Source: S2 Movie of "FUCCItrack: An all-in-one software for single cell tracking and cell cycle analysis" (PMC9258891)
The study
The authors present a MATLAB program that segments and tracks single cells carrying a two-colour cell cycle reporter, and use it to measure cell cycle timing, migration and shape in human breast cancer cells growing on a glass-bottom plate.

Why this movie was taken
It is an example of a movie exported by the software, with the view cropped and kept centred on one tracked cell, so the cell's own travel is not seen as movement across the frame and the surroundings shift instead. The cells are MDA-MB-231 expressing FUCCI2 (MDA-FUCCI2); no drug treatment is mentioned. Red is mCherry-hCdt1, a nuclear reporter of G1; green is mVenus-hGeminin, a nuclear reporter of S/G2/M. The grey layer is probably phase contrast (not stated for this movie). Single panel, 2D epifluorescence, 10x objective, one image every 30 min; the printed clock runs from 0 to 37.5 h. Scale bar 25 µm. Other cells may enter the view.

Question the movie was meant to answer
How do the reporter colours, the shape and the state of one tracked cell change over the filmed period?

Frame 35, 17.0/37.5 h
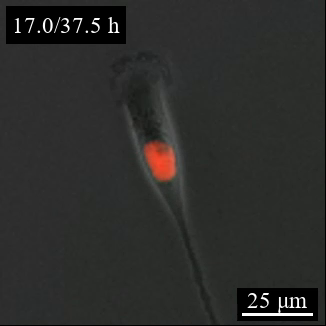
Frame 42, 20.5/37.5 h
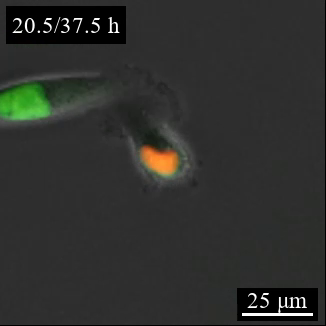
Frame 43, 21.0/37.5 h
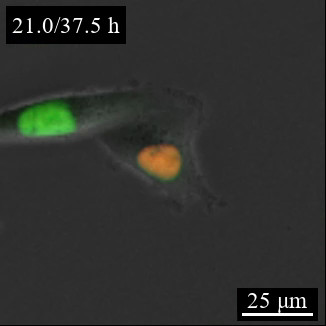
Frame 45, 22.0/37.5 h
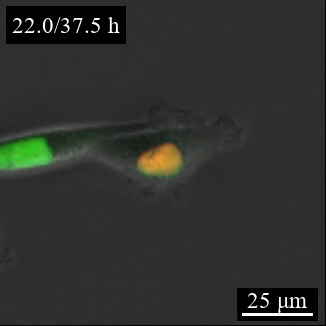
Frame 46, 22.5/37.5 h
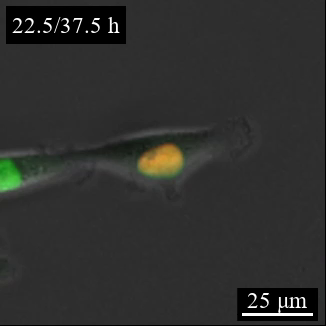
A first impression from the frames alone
HCdt1 stays high for about 10 h after geminin appears. Seen: nuclear geminin is barely detectable at 16 h and clear by 17 h. Summed hCdt1 stays roughly level until about 26 h and then falls slowly. Known: SCF-Skp2 removes the FUCCI2 hCdt1 fragment after S entry, so a double-positive nucleus is usually read as G1/S or early S. Inference: APC/C-Cdh1 inactivation and effective hCdt1 destruction are widely separated in this cell. Skp2 or CDK2 activity could build up late, S phase could start long after geminin rises, or synthesis could offset destruction. If so, the double-positive state may span a pause between Cdh1 inactivation and S entry, or much of S phase itself, and software thresholding on colour would misplace S entry by hours.

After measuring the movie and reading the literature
Red G1 marker fades slowly after geminin appears
In this breast cancer cell the red G1 marker does not vanish when the green S/G2 marker appears: it holds for about 2 to 4.5 hours, then fades slowly and is still visible just before division, which fits known slow removal of this reporter, although no movie here shows when DNA copying starts.

No test here dates DNA replication or measures reporter half-life, so the cause is untested. What can be said is how long red and green coexist: 13 h or more in 5 of 5 cells measured, two MDA-MB-231 and three MCF7.

The tracked cell begins to accumulate geminin at 15.5-16 h. The first reader is right that hCdt1 does not collapse then, but the plateau is overstated. Summed red peaks at about 18 h, is 0.98 of plateau at 20 h, 0.93 at 22 h, 0.81 at 25.5 h, 0.63 at 29 h and 0.40 at 36.5 h. The fall begins about 2-4.5 h after geminin. It does steepen after 26 h, but that break is sharpened by a one-frame brightening of both colours as the cell contracts, and clipping flattens the top.

The red is real: green-only neighbours in the same movie have red of about 0-12 at green 89-115. A 7% bleed allowance still leaves about a quarter of plateau before mitosis.

Lengths vary. The S1 cell loses red completely after about 13 h. Two MCF7 sisters keep level red to division; a third holds its summed red about 10-12 h while its mean falls. So the 10 h plateau fails in 0 of 2 MDA cells but is approached in 3 of 3 MCF7 cells. Red survives to division in 3 of 4 cells followed that far.

The paper does not discuss the overlap, but Fig 3B plots about 10 h of it in Cell #8, and the user guide has a rule for mCherry that never falls below 5% before division. Timing uses mVenus at 5%, so slow red loss does not shift the software's S entry. S4 Fig, an MCF7 nucleus in both channels, remained unopened.

The best reading is ordinary. Geminin follows the PCNA rise by about 16 min in another line; the hCdt1(30/120) fragment is an SCF-Skp2 reporter without the rapid degradation of PIP-FUCCI. Yellow Fucci(SA)5 cells hold 2-4C DNA, and HT1080 FUCCI cells stay yellow for 6-8 h. By inference the double-positive state covers much of S phase. Against a simple link, aphidicolin-blocked HT1080 cells still turn green, and red here can outlast S. Low Skp2/CDK2 activity or strong synthesis could explain the spread.

Verdict: real, overstated for this cell, a new case of known reporter behaviour.

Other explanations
1. Long pause between Cdh1 inactivation and S entry. FOR: nuclear area is flat (about 1,000 px) to 20.5 h, then grows. AGAINST: that stretch coincides with an elongated then contracted cell; geminin and PCNA rise almost together in another line; yellow cells hold 2-4C DNA. Not tested here. About 10%. 2. Low Skp2/CDK2 activity, or synthesis outpacing destruction. FOR: red stays level to division in two MCF7 sisters and summed red holds about 10-12 h in a third cell; incomplete loss in the main cell. AGAINST: no half-life or expression data. It overlaps with the best explanation as the source of spread; about 35% as a main contributor. 3. mVenus bleed-through. AGAINST: green-only nuclei have red about 0; red falls as green rises. Under 3% as the cause, though the 7% allowance removes about a third of late residual red. 4. Scaling, clipping or focus. FOR: clipping at 18-20.5 h, two-colour bump at 26 h. AGAINST: stable grey layer, opposite colour trends. Under 5% as the whole cause; it shapes the plateau. 5. Bleaching cannot make red persist, but could add to its decline; not measured.

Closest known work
Nearest: PMC4585873 (opened): untreated HT1080 FUCCI cells have some red and some green for about 6-8 h of S phase (its table gives 2 h of early S), over 20 h in some selinexor-treated cells. Same phenomenon; differs in cell line and shorter untreated overlap. PMC9258891 (opened, source): Fig 3B Cell #8 overlaps roughly 10 h, but red reaches baseline about 12 h before division. PMC10958192 (opened): Fucci(SA) is the SCF-Skp2 type; yellow Fucci(SA)5 cells have 2-4C DNA. PMC7705701 (opened): reads double-positive Fucci(SA) HeLa cells as early S. PMC5464964 (opened): PCNA rise precedes mAG-hGem by 16 min; no Cdt1 trace in passages read. PMC11219882 (opened): PIP-FUCCI probe lost in under 30 min at S entry. PMC11564245 (abstract only): PIP-FUCCI delineates stages other reporters do not. Left as new: only the measured length and persistence to division in a few untreated MDA/MCF7 cells.

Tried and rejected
Bleed-through tested on green-only neighbours and late S1 frames: rejected as the cause. Grey-layer rescaling: no jump after 15 h. Clipping: present but limited. Pre-3 h red sums discarded, mask merges both daughters. S4 rejected, panels look frame-scaled. S3 right-sister sums after 18 h discarded, mask merging. The claim that the software would misdate S entry from red was rejected: it uses mVenus at 5%. Searches did not return the original PIP-FUCCI or Fucci(CA) papers. Not run: any replication marker, reporter half-life, and the paper's other tracked cells.

